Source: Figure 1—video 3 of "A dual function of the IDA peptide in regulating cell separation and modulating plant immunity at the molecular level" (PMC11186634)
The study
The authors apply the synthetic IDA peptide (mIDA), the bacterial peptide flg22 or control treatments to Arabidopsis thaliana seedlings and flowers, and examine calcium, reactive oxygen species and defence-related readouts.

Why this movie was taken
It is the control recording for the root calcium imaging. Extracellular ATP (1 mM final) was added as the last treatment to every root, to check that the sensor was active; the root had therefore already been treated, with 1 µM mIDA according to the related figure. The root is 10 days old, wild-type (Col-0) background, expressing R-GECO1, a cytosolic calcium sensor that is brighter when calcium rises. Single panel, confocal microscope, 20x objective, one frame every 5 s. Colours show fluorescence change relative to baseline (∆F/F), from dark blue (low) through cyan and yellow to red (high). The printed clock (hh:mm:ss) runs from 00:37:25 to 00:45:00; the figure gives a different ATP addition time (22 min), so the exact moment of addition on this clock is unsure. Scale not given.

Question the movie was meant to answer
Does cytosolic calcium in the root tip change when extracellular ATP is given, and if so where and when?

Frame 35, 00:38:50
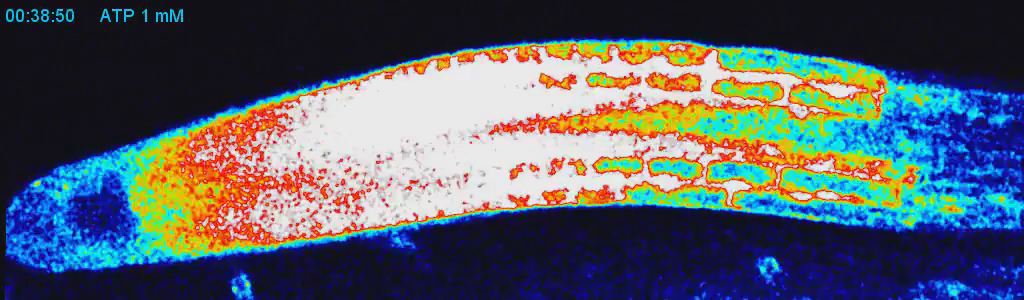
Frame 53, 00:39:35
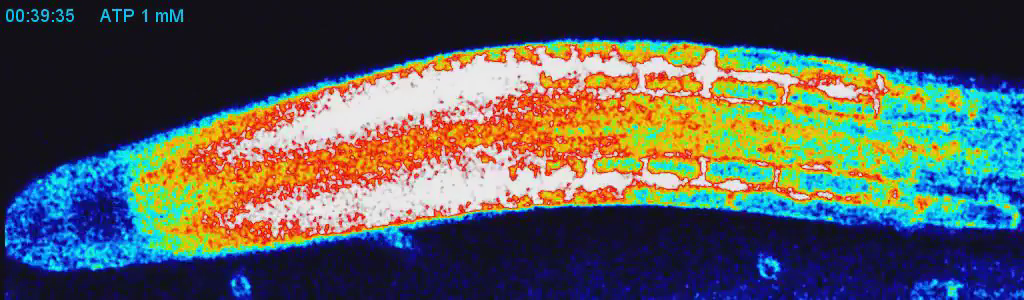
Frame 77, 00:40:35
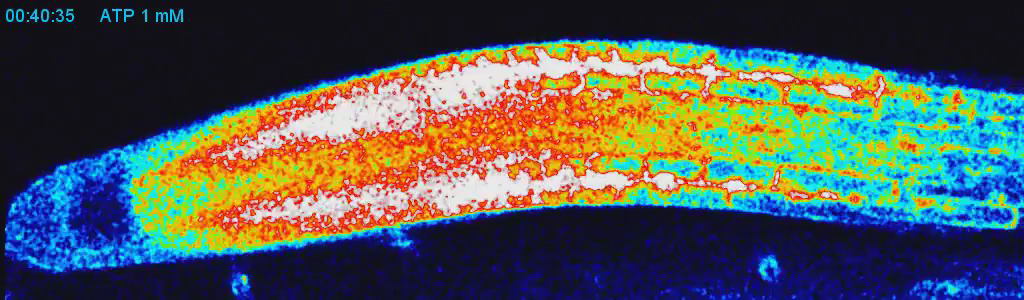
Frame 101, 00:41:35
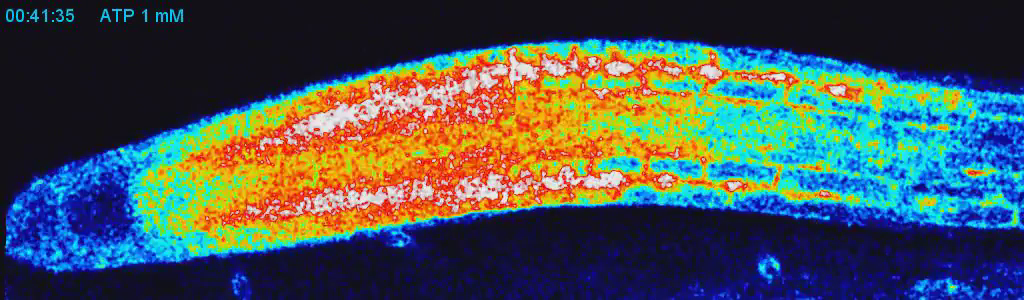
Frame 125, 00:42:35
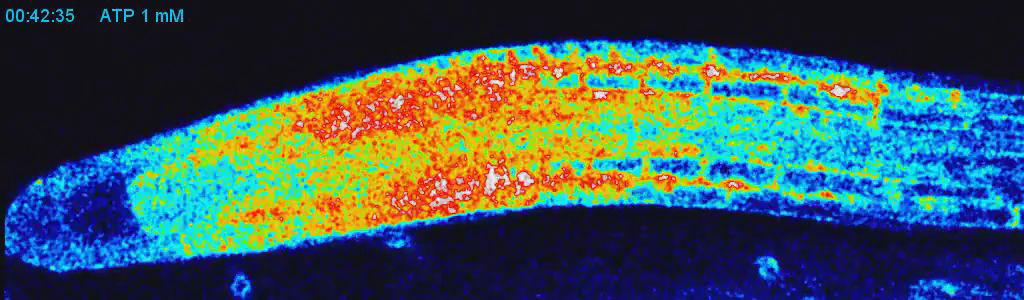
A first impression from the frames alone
A single elongated cell acts as a damped calcium oscillator, separate from its neighbours. Seen in frames: the same cell outline brightens at about 00:38:45, 00:39:50, 00:41:05, 00:42:10 and 00:43:35, each time more weakly, with intervals of about 65-85 s. Adjacent cells stay low in the later pulses. The signal follows the inner edge and end wall, so most of the cell takes part, not one moving spot. Inference: each cell may carry its own release, clearance and refractory loop, started by the ATP response and then running down. Non-synchronised single-cell oscillations after ATP are reported in the work cited in the notes. The five-cycle, near-regular sequence in one identifiable cell is still unusually clear. It could be hidden in a whole-root average.

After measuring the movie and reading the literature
Single inner root cells pulse after ATP
In the one ATP-treated root filmed, a cell-sized strip just inside the cortex, and two other small sites, show four or five calcium pulses about a minute or more apart that the whole-root average smooths away.

First, the limits. This is one root, already treated with mIDA, seen through a saturating colour scale, without a cell-layer marker or a calcium-insensitive channel. Cause, mechanism and layer identity are therefore untested.

The pulses themselves are real. When ATP arrives, calcium rises from the tip upward and declines over about six minutes. On that decline, a strip about 80 pixels long peaks at clock 38:50, 39:50, 41:05, 42:10 and 43:35; the first peak is the ATP wave, so four are repeats. None of 338 comparison patches fluctuates as strongly. The strip's halves pulse almost together (r 0.91), and it is quiet before any treatment in the mIDA movie of the same root. Drift and regional brightness changes do not explain it.

Three parts of the reading need correction. The pulsing cell is probably not the outlined cortex cell: its outer edge, lumen and rootward end wall do not follow, the pulse profile lies inward, and the strip has its own ends. Its shootward end wall does fluctuate, which counts against this. In the shootward zone, 7 of 40 patches just inside the cortex pulse repeatedly, 2 of 51 deeper, and 0 of 116 in the outer layers. Endodermis is the simplest inference. 'Damped' is not supported: trough-to-peak amplitude stays at 0.14-0.18 of the display range, though early saturation hides true size. And the cell is not alone: three clear sites exist.

Are they independent? One site is out of phase with the first (r 0.28). The other, on the opposite flank, repeats its intervals 10 s later (r 0.87). No other far patch of 363 matches as well, but the pair was chosen after looking, and moderate matches are common (median 0.50 between strong distant patches). Two similar cells started by one passing wave would look like this; coupling is not excluded.

Neither other movie opened shows the train: mIDA gave two isolated spikes in the strip, and flg22 does not resolve this zone. The paper plots ATP in roots as one smooth rise and decay; supplements 2-4 of Figure 1 show no ATP response, and Figure 2 supplement 3 shows a single floral wave.

The phenomenon is known. A review says unsynchronised single-cell oscillations underlie the averaged ATP signal, and elongation-zone epidermis oscillates after ATP. A GCaMP3 study describes oscillation in a cortex line but not the endodermis line. The 2010 paper could not be opened.

Verdict: a clear but mislocated, not demonstrably damped, example of known behaviour. The inner position and the matched pair are the only possibly new elements, each resting on one root.

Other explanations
1. Cytoplasm of the outlined cortex cell (first reader): about 0.2. For: contact with its inner edge, fluctuating shoot-end wall. Against: other edges and lumen do not follow, profile inward.
2. Motion, focus or laser artefact: about 0.03. Against: drift after u24 within about 0.4 px, smooth regional mean, different timing at B. Local cytoplasmic movement is not formally excluded without a calcium-insensitive channel.
3. Wider repeated waves sampled locally: about 0.1. For: A-C match at 10 s lag; median best-lag correlation of far patches with A is 0.35 and of strong distant pairs 0.50, so matches are common at a moderate level. Against: regional mean r 0.16.
4. Chance peaks in noise: under 0.02.
5. Carry-over from mIDA: cannot be separated; strip A was back at baseline level by the end of video 1.

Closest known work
Nearest opened: PMC6943698 (passages), review stating that non-synchronised single-cell [Ca2+]cyt oscillations underlie the averaged eATP signal, citing Tanaka 2010, Krebs 2012, Costa 2017. Same: single cells, eATP, not synchronised. Left as new at most: position just inside the cortex, and one matched pair across the root.
PMC5835324 (passages): GECO sensor, Arabidopsis elongation-zone epidermis, 100 µM ATP, sharp peak then smaller oscillations at 1.94 per min; here about 0.8 per min and not epidermal.
PMC7503278 (passages): cell-type GCaMP3; cortex line oscillated over 10 min after ATP in MS-adapted roots, endodermis (SCR) line described without oscillation, as tissue traces. This partly counts against an endodermal reading.
PMC3797704 (passages): light-sheet Cameleon, cytosolic oscillations after 0.1 mM eATP.
PMC10286661 (passages): eATP root wave; only a reference matched the search words.
PMC2949047, Tanaka 2010, 'Extracellular nucleotides elicit cytosolic free calcium oscillations in Arabidopsis': not in the open collection, known by title and citations; probably the direct precedent.

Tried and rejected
Whole cortex cell as the oscillator: rejected by edge-by-edge traces. Damped pulse amplitude: not seen, and saturation forbids a ∆F/F fit. Global intensity or focus change: rejected. Train under mIDA: only two spikes. Counting cells from thresholded correlation maps: patches merge and split with threshold, so only A, B and C are relied on. 'Strongest in the endodermal file', from my first version, is dropped: deeper patches fluctuate as much by SD, and B straddles the layer line. Pair test: 0 of 363 far patches reach 0.87 with A (best 0.80, at site C); 0.3% of 3,020 distant pairs of strong patches do. A first drift script failed on a keyword and was rerun.

